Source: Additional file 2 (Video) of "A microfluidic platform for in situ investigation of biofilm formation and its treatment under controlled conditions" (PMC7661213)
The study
The authors build a microfluidic flow cell in which Escherichia coli (strain DH5α) can be watched under the microscope as they attach to glass, grow and are treated with an antibiotic, all under controlled flow.

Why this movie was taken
It comes from the first tests of a simple chip, before the final flow cell was designed. The chip has one straight channel, given in the text as 100 µm wide, made of the silicone PDMS bonded to glass. A suspension of bacteria in M9 (a nutrient-poor medium) was pumped through continuously at 2 µl/min. Filming began after 3.5 h of perfusion and spans 7 min (88 frames, so about 5 s apart if evenly spaced). It is a single greyscale transmitted-light view without a fluorescent marker; the exact contrast method and the flow direction are not stated for this movie. Scale bar 50 µm.

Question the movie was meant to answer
How are bacteria distributed across the floor and along the sidewalls of a narrow channel under continuous flow, and what happens to them over several minutes?

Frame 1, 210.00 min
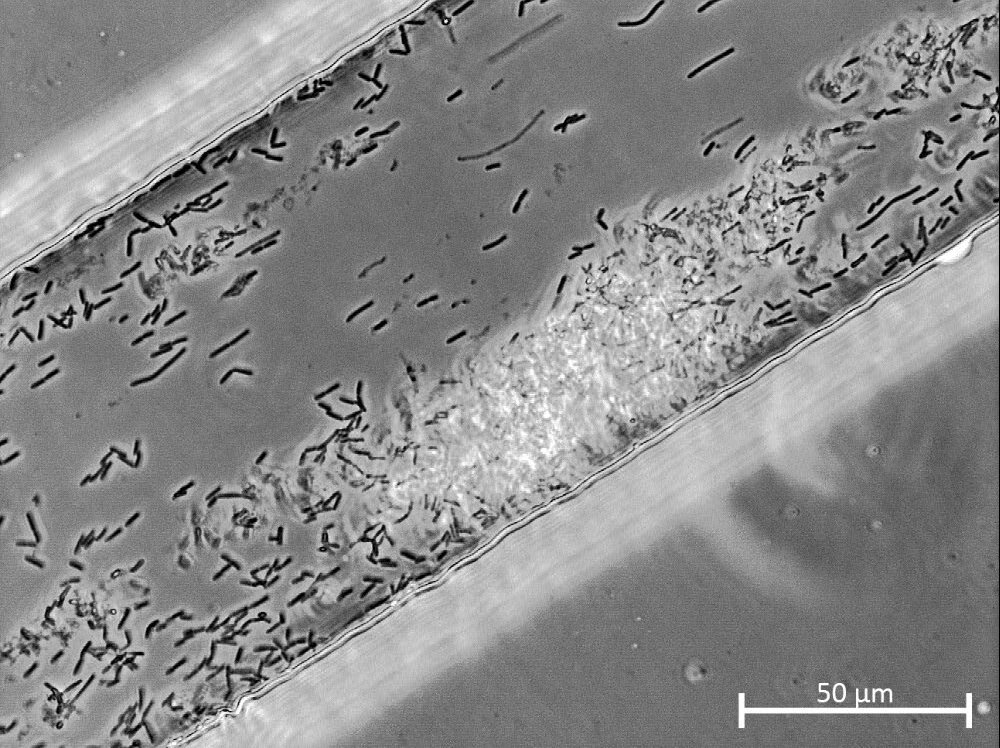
E. coli DH5α are colonising a channel about 100 µm across, glass-floored with PDMS sidewalls, while pumped medium brings more cells and carries loose ones away. Bacteria in such channels typically reach a surface in the current, bind loosely, then hold on more firmly through surface structures such as fimbriae and secreted polymer. Laminar flow is slowest along walls and in corners, so cells there should feel less drag. The movie asks whether this pattern persists over minutes, and whether cells arrive, grow, shift or detach.

After 3.5 h, colonisation is well advanced but uneven. Sharply focused rods, mostly a few micrometres long, lie singly on the mid-channel floor, many parallel to the channel, as expected if flow turns them before or after attachment. Cells are denser near both sidewalls, and one sidewall carries a large aggregate with a core tens of micrometres wide. Its bright, blurred interior suggests cells stacked above the focal plane, while individual rods remain resolvable at its thinner fringes. V-shaped pairs could be recent sisters or chance contacts. A few long, faint cells are probably filaments lying or drifting above the floor. One frame cannot separate growth from capture, or show whether matrix binds the mass.

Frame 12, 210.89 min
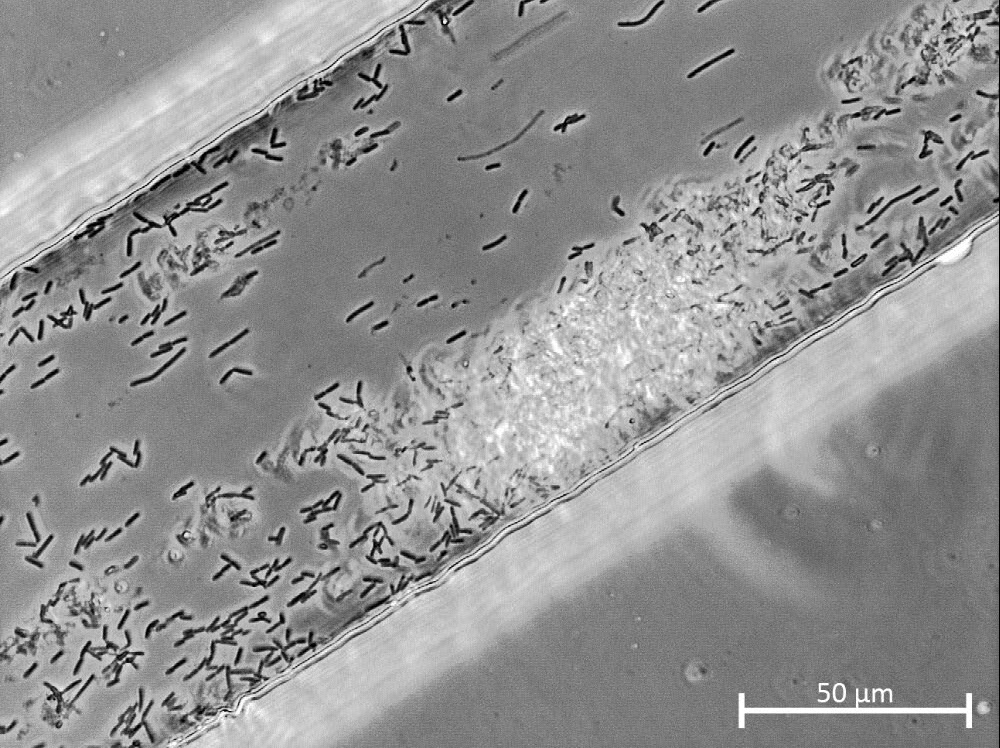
The aggregate against the sidewall is yielding to the flow and creeping along the channel as a loosely connected body, while most bacteria bound to the glass stay put. In under a minute the interior of its bright core advances about 5 to 6 µm, and its rear edge retreats by a similar distance in the middle and further beside the wall, uncovering sharply focused rods that the mass either passed over or left behind. The smaller clump ahead of it held still at first, then moved the same way by about 4 µm. Growth in M9 is far too slow to explain this, so drag is the likely cause, which would make this the downstream direction. Cells moving together suggest entanglement or secreted polymer; other biofilms flow viscoelastically under shear.

Single rods in mid-channel barely move, so their individual hold on glass outlasts the drag that shifts the stacked cells. The long faint cells also largely keep their places, so they are tethered or attached rather than drifting freely.

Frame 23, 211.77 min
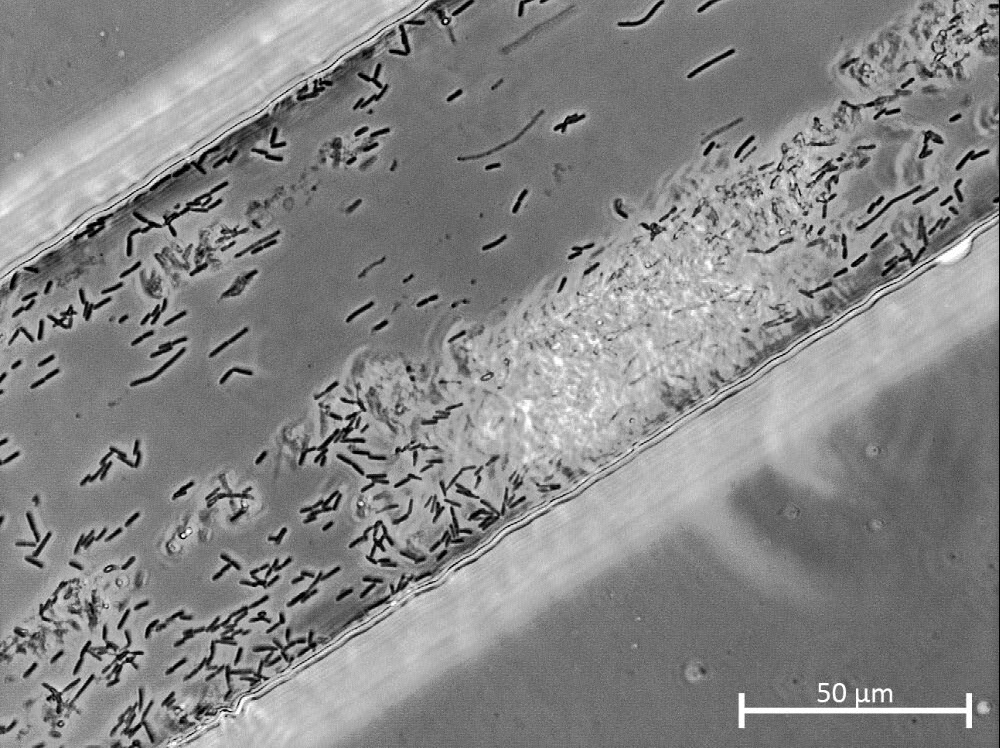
The sidewall aggregate keeps creeping in the presumed downstream direction at about its earlier pace: its core advances another 5 to 6 µm in 53 s, easing only towards the end, and more glass-bound rods come into sharp view where the core thins beside the wall. At the same time its tail is being resupplied. A blurred, loosely packed clump gathers over about a minute on the tail's mid-channel side, partly hiding rods that were clear before, and smaller clumps behind it move the same way by about 5 µm. Together these suggest a relay in which upstream clumps slide over attached cells and catch on the mass ahead. The blur implies that the moving cells sit above the glass, where flow is faster and hold is weaker.

The aggregate can therefore enlarge by capturing clumps as well as by division, though some of the new clump may be rearranged tail material. Most mid-channel rods stay fixed, so the mobility belongs mainly to clustered cells.

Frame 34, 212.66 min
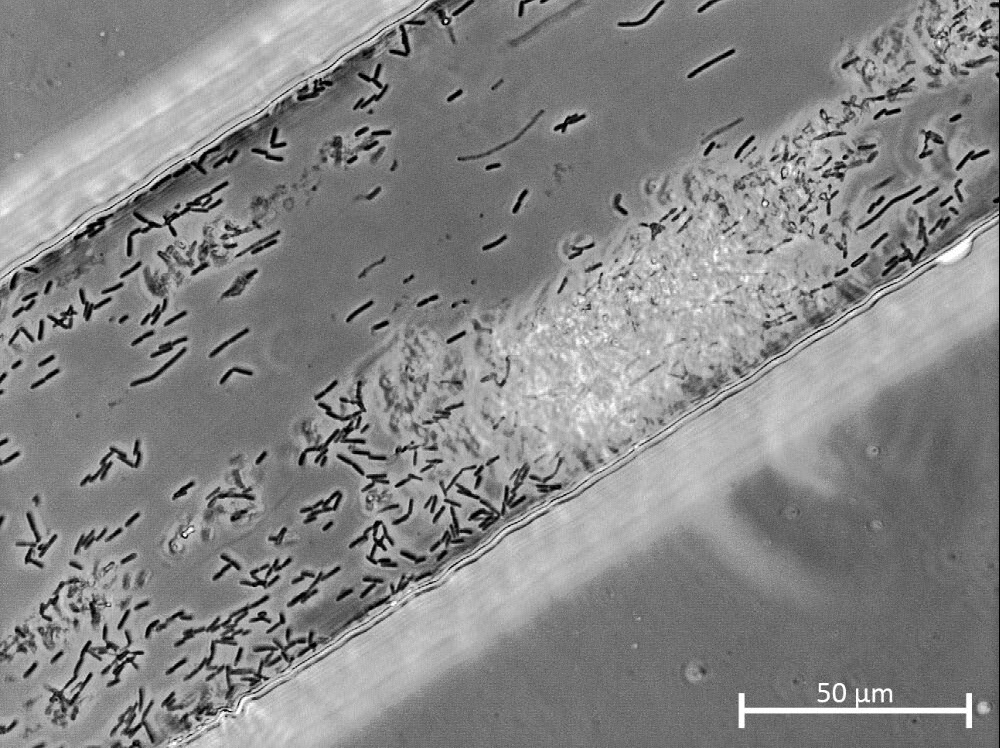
The trailing clump is closing on the main aggregate, so cell groups in this sidewall layer are travelling at different speeds and piling together. The clump moves roughly 7 µm downstream while the core advances only about 4 µm, and the two now form a nearly continuous blurred mass. The core's brightest rear part becomes more even, as if stacked cells were spreading forward. That fits slow shear of a loosely bound mass, though a change in height or focus could also dim it.

Where the mass draws back beside the wall, more sharp rods emerge on the glass, again consistent with cells sliding over an attached layer. Isolated rods nearby hold their places. One short bent cell or pair at the mid-channel margin changes orientation without leaving, so it is probably tethered at one point. Late in the interval, small out-of-focus bodies appear along that margin, possibly newly snagged cells, but their origin is not visible.

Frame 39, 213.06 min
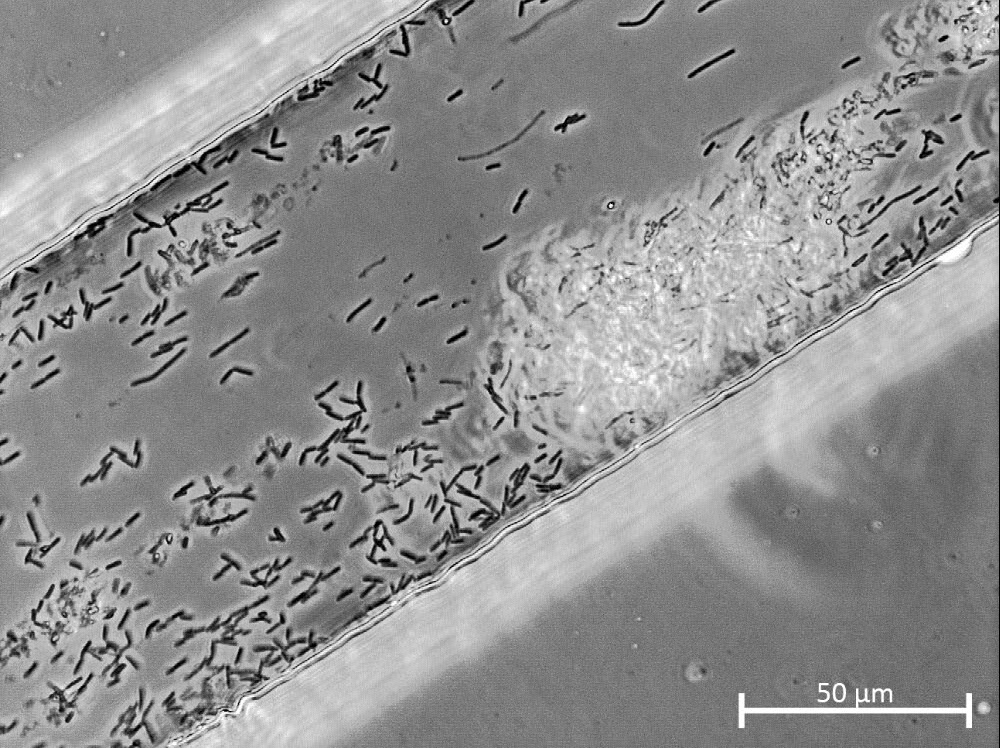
The sidewall aggregate has gone from slow creep to a sudden slip: within about 5 to 10 s the trailing clump gives way and moves downstream, mostly into the core. The rear of the combined mass jumps roughly 30 µm, while the core itself advances about 8 µm, becomes rounder and swells several micrometres into mid-channel, as expected if arriving cells pile up against a slower body. A small remnant lingers behind for about 5 s, then also clears, leaving scattered rods.

The uncovered glass-bound rods keep their positions, strengthening the idea that the mass fails at weak contacts above a firmly attached layer. The clump farther ahead also advances about 10 µm, and clumps far upstream along the same wall shift in the same 5 s step. A brief rise in flow could link these events, though independent yielding remains possible. The bent margin cell that had been turning now shows as a small ring with a bright centre in the same place, so it has probably tipped on end around its attachment as the mass swept past.

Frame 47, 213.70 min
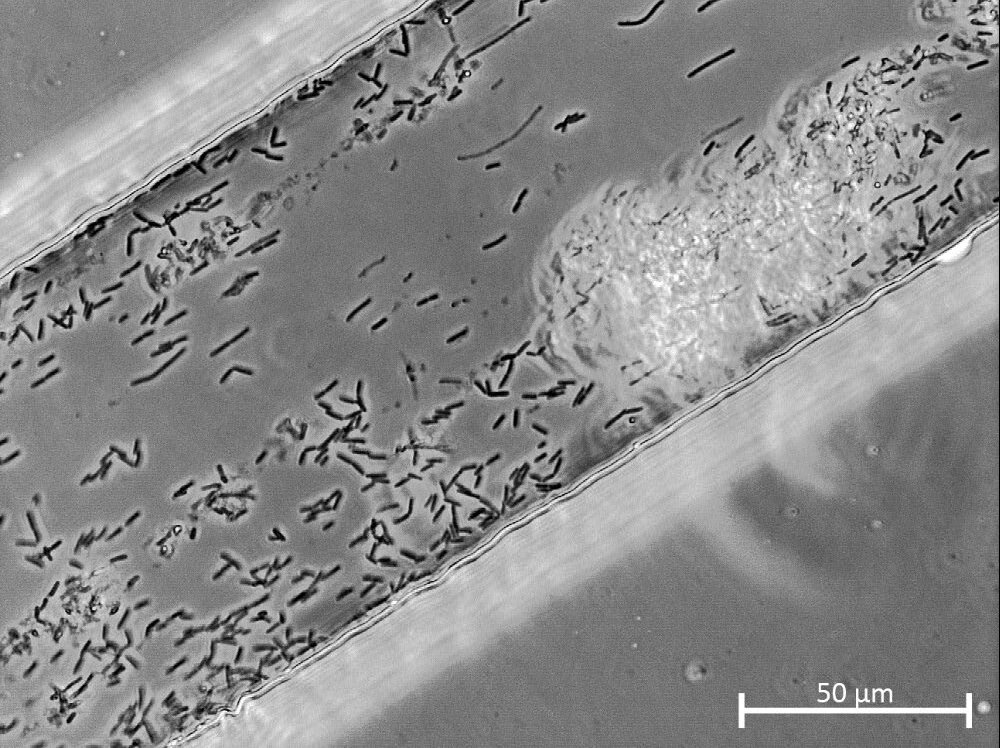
The sidewall aggregate yielded without breaking away: its slip fades within about 10 s, nearly pauses, then gathers speed again. The core advances about 12 µm in nearly 40 s, about 3 µm of it in the last 5 s, and its rear retreats further beside the wall, where more sharp rods emerge still fixed to the glass. The clump ahead advances by a slightly smaller distance, so most of the mass travels together. Its front half also swells toward mid-channel, leaving a shallow notch between two rounded lobes. Probably loosely bound cells are being pushed and rearranged against slower ones ahead. The bent margin cell lies flat again where it had stood as a ring, which supports tipping on a lasting attachment, before the swelling mass covers it.

Clusters near the opposite sidewall are mobile too. Within the first 5 s, a small group of rods there is replaced by a longer string of cells extending about 15 to 20 µm farther downstream, which then largely holds. This could be the same group slipping and re-catching, or newly captured cells. The core was still sliding about 3 µm in that step, so a shared rise in flow remains as plausible as separate local yielding.

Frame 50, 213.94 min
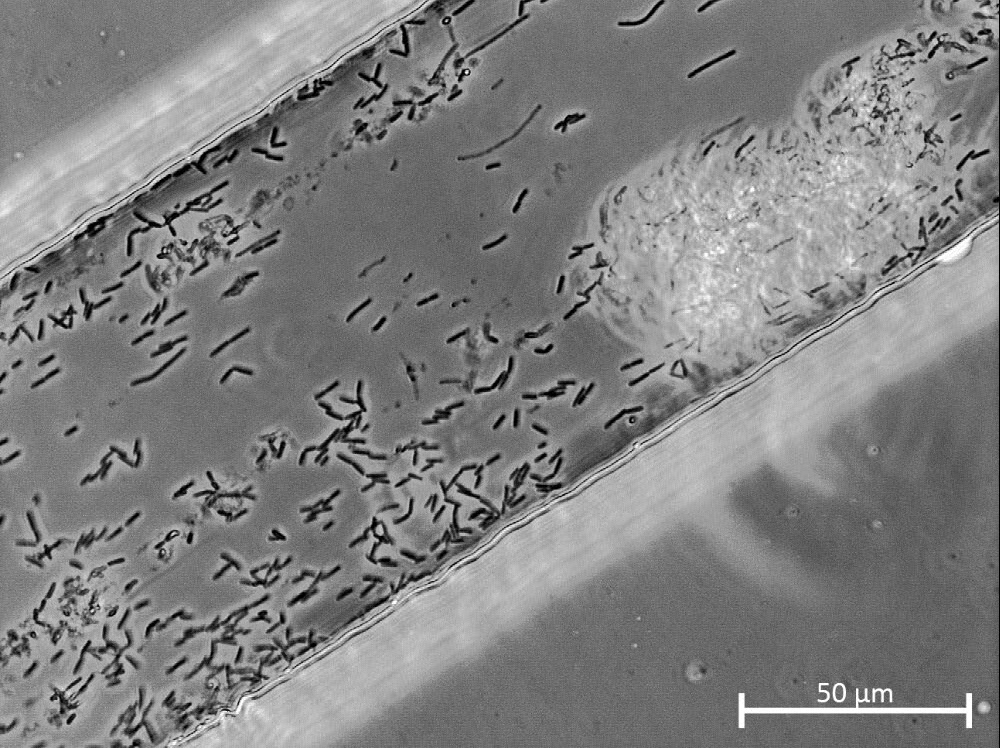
The sidewall aggregate is slipping again, faster than in the preceding creep: its rear moves roughly 10 to 15 µm downstream in about 15 s, with nearly half of that in the last 5 s. The clump ahead also advances by several micrometres, and the rear lobe lengthens and loses its rounded bulge, as expected of a cohesive but deformable mass yielding in bursts.

The slip plane is clearer here. Several rods seen inside the trailing edge stay put as the mass leaves them, and a triangle of rods emerges beside the wall without moving. These cells hold to the glass while the cells above slide past. The hold is not uniform: a branched chain of rods just behind the aggregate begins to come apart in the last 5 s.

The wake is already being restocked. A blurred clump appears among attached rods there, perhaps loosened from a fuzzy patch slightly upstream, and a bent cell and, farther off, one sharp rod appear on previously bare floor, possibly new arrivals. Clumps upstream along the same wall also shift late, while cells along the opposite sidewall barely change. That favours local yielding here, although firmer attachment opposite could also resist a brief rise in flow.

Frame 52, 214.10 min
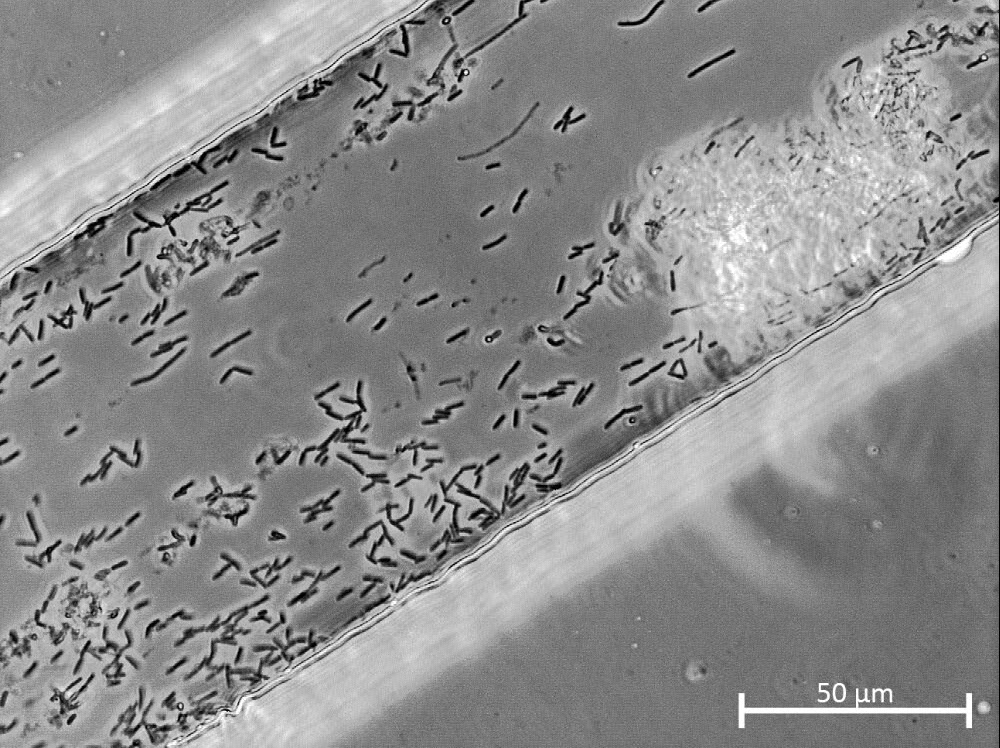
The aggregate keeps slipping, and this time the mass also tears. In the first 5 s the core's trailing edge draws back roughly 10 to 12 µm, while cells inside the core advance only about 2.4 µm; in the next 5 s the interior moves about as much again. Most of the rear's retreat is therefore tail being shed or packed into the core, rather than the whole body jumping. The clump ahead advances just 3 to 4 µm, mostly in the second half, so the core shortens. Its brighter rear centre probably reflects cells stacked against slower ones.

Several blurred groups lag behind on the mid-channel side, beside a line of glass-bound rods. Those rods may be snagging the tail, so bonds between loosely held cells fail as well as contacts with the floor. Most newly uncovered rods stay fixed, but the branched chain just behind loses members until one end-to-end pair is left.

The clump that had seemed to restock the wake has already dispersed, with blurred cells now farther downstream. In mid-channel, a tight rod group opens into an X without leaving, in the same step as the tear, suggesting pivoting on partial attachments. The recently arrived bent cell tips into a ring, and another sharp rod appears on bare glass in the last 5 s, probably a capture.

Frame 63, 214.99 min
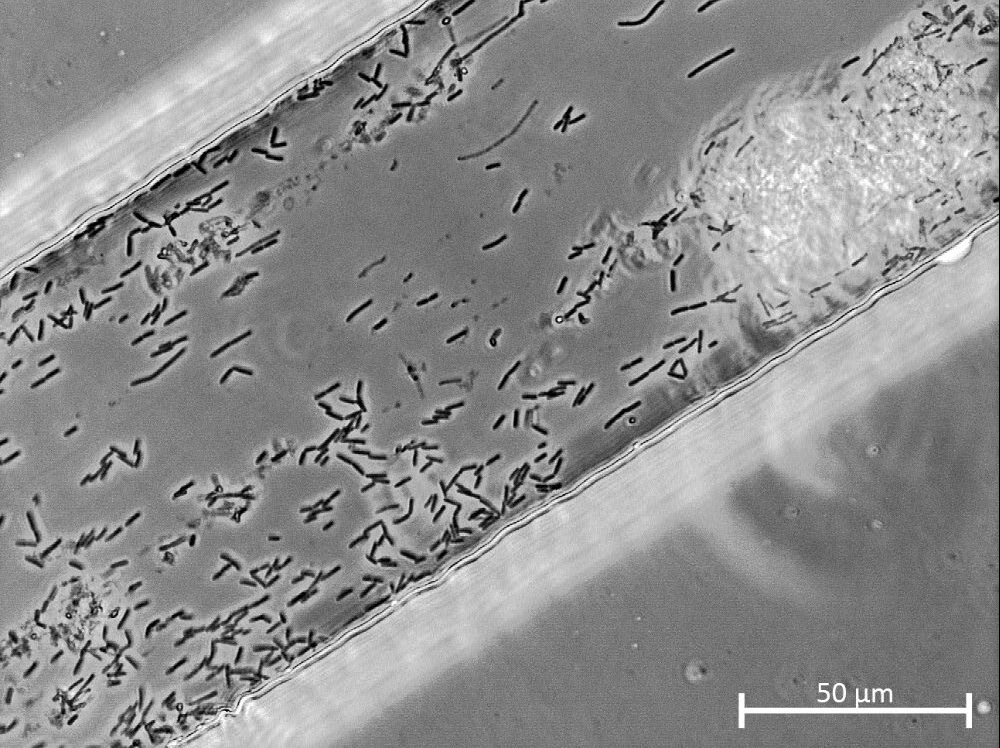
The sidewall aggregate has settled back into creep and is compacting lengthwise. Its rear slips several micrometres in the first 10 s, then slows, for roughly 10 to 13 µm in all. The notch between the core and the clump ahead largely fills, so they now form one nearly continuous body. The core's concentrated bright spot spreads out, probably because stacked cells are being redistributed, though a change in height could contribute.

The tear has not spread. Blurred groups still hang beside the line of glass-bound rods, which supports snagging, and other loose material comes and goes in the wake. A branched group of rods sharpens at the trailing edge while staying put, as do a star-shaped group and rods beside the wall, so the attached layer continues well beneath the mass.

Attachment in mid-channel is not always lasting: the sharp rod that had landed just before this interval vanishes about 30 s into it, presumably detached after holding for roughly 35 s, while its neighbours and the X-shaped group stay. Capture there is therefore partly offset by loss.

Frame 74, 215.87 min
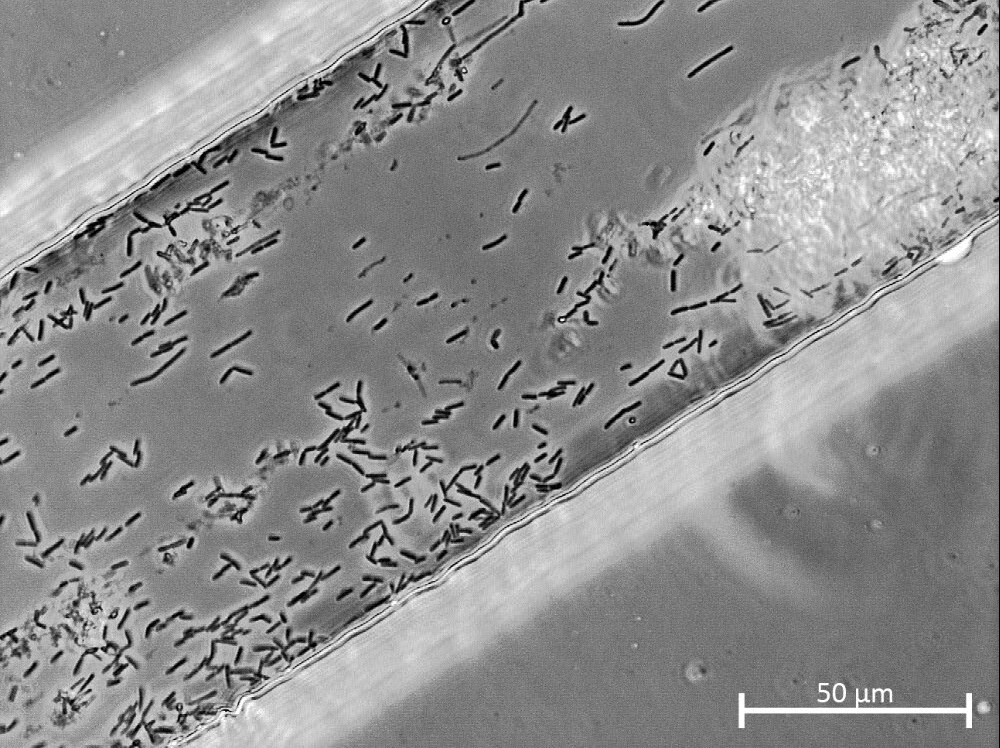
The sidewall aggregate stays in creep, without another burst, and its rear is being reshaped by what still holds it. Over about 53 s the core withdraws only about 5 to 10 µm downstream, and its rounded mid-channel shoulder becomes an oblique wedge tapering toward the snagging rods. In the last 10 to 20 s a grainy strand of cells is left along that taper, suggesting that cell contacts stretch and shear while the bulk moves on. The core's interior also looks grainier, perhaps because stacked cells are spreading into a thinner layer, though a focus change could contribute.

The attached layer largely holds. The V-shaped rods beside the wall sharpen in place, and the star-shaped group keeps at least one dark arm and its base rod. Its remaining arms shift and blur late on against the grainy strand, so they were probably pivoted or hidden by passing cells; the movie cannot show whether any was lost.

Mid-channel, one sharp rod appears on bare glass about halfway through and remains, probably another capture. Most neighbours, including the X-shaped group, hold position.

